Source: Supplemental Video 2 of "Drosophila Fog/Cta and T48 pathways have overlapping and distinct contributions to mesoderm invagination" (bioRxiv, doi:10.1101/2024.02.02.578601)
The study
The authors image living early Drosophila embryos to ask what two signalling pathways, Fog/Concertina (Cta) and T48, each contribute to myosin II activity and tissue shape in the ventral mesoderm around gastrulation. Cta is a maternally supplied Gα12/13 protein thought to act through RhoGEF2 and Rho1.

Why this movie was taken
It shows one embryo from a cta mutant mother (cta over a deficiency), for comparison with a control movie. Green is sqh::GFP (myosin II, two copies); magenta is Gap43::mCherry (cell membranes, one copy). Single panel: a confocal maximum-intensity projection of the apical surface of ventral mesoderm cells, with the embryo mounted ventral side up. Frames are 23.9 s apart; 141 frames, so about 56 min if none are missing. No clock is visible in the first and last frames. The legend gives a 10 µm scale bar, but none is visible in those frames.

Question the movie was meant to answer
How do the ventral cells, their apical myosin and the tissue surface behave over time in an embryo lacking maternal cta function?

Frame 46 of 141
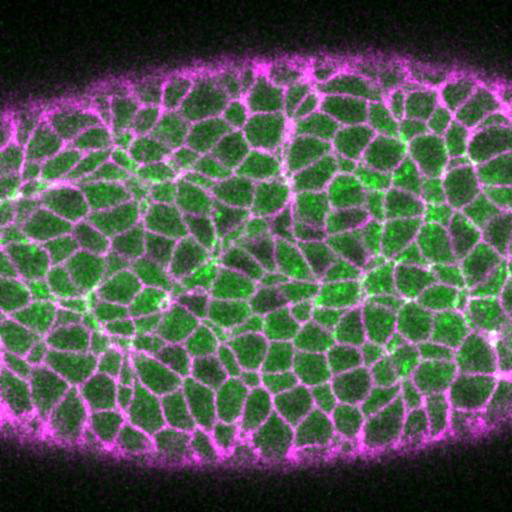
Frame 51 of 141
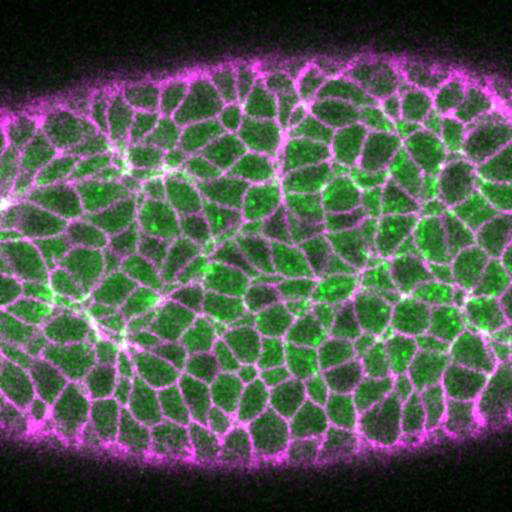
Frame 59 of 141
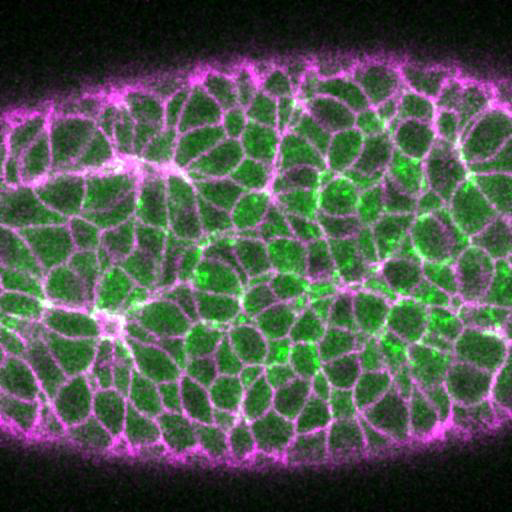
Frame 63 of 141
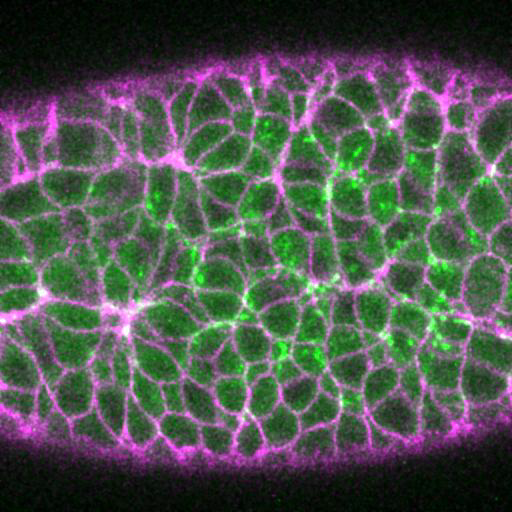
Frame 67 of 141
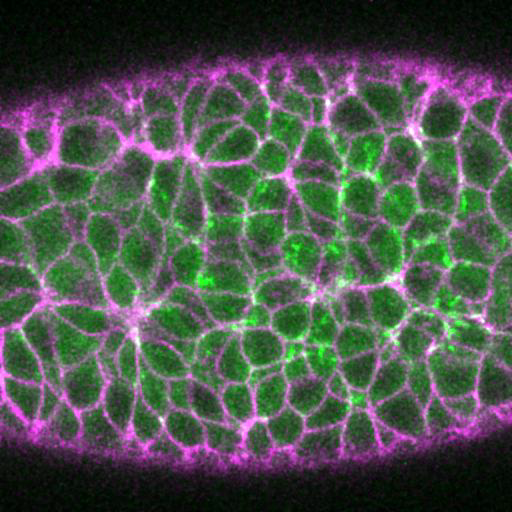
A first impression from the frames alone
Myosin amount and constriction are uncoupled along the embryo: most foci at one end, most collapsed apices at the other. Seen: one end carries many bright medial sqh::GFP foci that flare and fade while apices stay mostly broad. The other end has fewer medial foci, yet apices collapse into knots, a rosette and a seam rich in Gap43::mCherry. A simple account in which cta loss only lowers myosin predicts that constriction tracks myosin. Inference: junctional coupling, persistence of activity, resistance from neighbours or regional Rho1 inputs may decide whether myosin becomes shape change. Alternatively, the knots may consume or hide their myosin as they sink.

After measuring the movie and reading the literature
Mutant fly cells: small apices collapse, large flare
In this one mutant fly embryo, one end has earlier myosin flashes but fewer collapsing cells than the other; the knots of collapsed cells are in fact rich in myosin, and starting cell size accounts for much of the difference, though a remaining difference between the ends could not be settled.

This rests on one embryo; no other supplied movie can test it, and the decisive size-matched comparison depends on the baseline frame.

Ventral mesoderm cells normally shrink their apices together, driven by myosin II. In this embryo lacking maternal Cta, the first reader saw most myosin foci at one end and most collapsed apices at the other, and proposed that myosin and constriction are uncoupled along the axis.

Half of that is in the pixels. Collapse is concentrated on the left: 28 of 55 cells lose more than half their apex, against 11 of 49 on the right, and optical flow agrees. Foci start about eight frames earlier on the right and are more often medial. But the left is not poor in myosin: by frames 49-54 the knot region is the brightest of six bins, with cables along membranes that turn white in the merge. Left cells about to collapse have four times the foci density of left cells that do not (6.37% vs 1.58%). Against this, shrinking raises density, and right non-constricting cells hold more foci per cell than left collapsing ones (3472 vs 2394).

At similar early foci, right cells mostly fail to shrink (median ratio 1.10, n=19, vs 0.05, n=12). Starting size is one reason. Larger apices shrink less at both ends (rho 0.52, 0.55), and left cells start smaller (745 vs 948 px). With the earliest baseline, frame 34, 8 of 54 large cells collapse against 23 of 38 mid-size cells, and the ends do not differ within size classes. With a later baseline, frames 35-40, mid-size cells differ strongly: 16 of 21 left, 2 of 14 right (p 0.0005). That baseline may already contain early shrinkage on the left; a single frame may be noisier. I cannot decide between them. Nearly all large myosin-rich cells (17 of 18) are on the right, so size and end are partly confounded.

Longer activity does not explain the left, since right cells stay active longer, and neighbour myosin adds no predictive power (p 0.92).

The source shows discontinuous myosin and a porous network but averages along the axis; it cites Xie et al. 2016, which I did not open, for apex-size dependence without Cta. Pulses that fail to constrict are known in wild type (PMC4445457).

Seen: the counts and correlations. Untested: cause. I read this as probably (about 0.5) a local instance of known size dependence; a true difference between ends stays open at about 0.2-0.25.

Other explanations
1. A real difference between ends in how myosin becomes constriction (the reader's reading). FOR: matched early foci of 2-5% (frames 37-43) give median ratio 0.05 left (n=12), 1.10 right (n=19), and the later-baseline size-matched counts above. AGAINST: no significant difference with the frame-34 baseline. Mid-size collapse on the right is patchy: 4/4 in the lowest block, 1/5 and 2/4 in the others (frame 34), so it is not uniform along the end. About 0.25.
2. Tug of war among neighbours. FOR: 69% of neighbours of active right cells are active, 40% left; own-minus-neighbour myosin correlates with ratio (rho -0.35, -0.33). AGAINST: neighbour myosin adds nothing to the model (p 0.92). About 0.1.
3. Persistence. AGAINST: runs are longer on the right (mean 8.4 vs 6.5 frames), although collapse truncates left tracks. About 0.05.
4. Display and density effects. White knots hide myosin in the merge; shrinking raises density; these account for part of the observation, not for the difference in collapse. About 0.05 as the whole story.
5. Mitotic rounding on the right. Cleavage rings show from about frames 85-89 in the stills, after the interval; entry into mitosis was not measured. About 0.05.

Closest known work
Nearest opened: PMC4445457 (Xie and Martin 2015; passages). Same: some myosin pulses do not constrict, persistence goes with ratcheting, neighbours compete without it. Differs: wild type and twist-depleted, unconstricting pulses are mostly weak; no cta movie or comparison of ends in the passages read.
Nearest in subject but NOT opened: Xie, Mason and Martin 2016 (Mol Biol Cell), 'Loss of Gα12/13 exacerbates apical area dependence of actomyosin contractility'; not returned by my search, known only through the source. Same: apex-size dependence in cta loss. Possible difference: as cited, large cells are late in accumulating myosin; here 17 large right cells have early foci and 0 of 17 collapse (frames 35-40 baseline).
PMC8284804, abstract only: constriction chains and stress feedback, not cta.
Left as new: only the end-to-end split and those large cells, in one embryo.

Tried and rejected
Left end poor in myosin throughout: rejected. Persistence: opposite sign. Neighbour myosin: p 0.92. Brightness falloff: pattern survives contrast normalisation. Field-wide uncoupling: rejected on the left (foci-ratio rho -0.34 to -0.67); on the right threshold foci are near zero (-0.01 to -0.11), but mean contrast (-0.24 to -0.27) and raw GFP (-0.34 to -0.40) do correlate, so uncoupling there depends on the measure. My first version said size removes the end effect; matched counts show that depends on the baseline, so it is narrowed. Counting cells by fresh segmentation was uninformative. First tracking script crashed and was corrected. Polarity: rightward flow after frame 61 suggests posterior is right; inferred only.

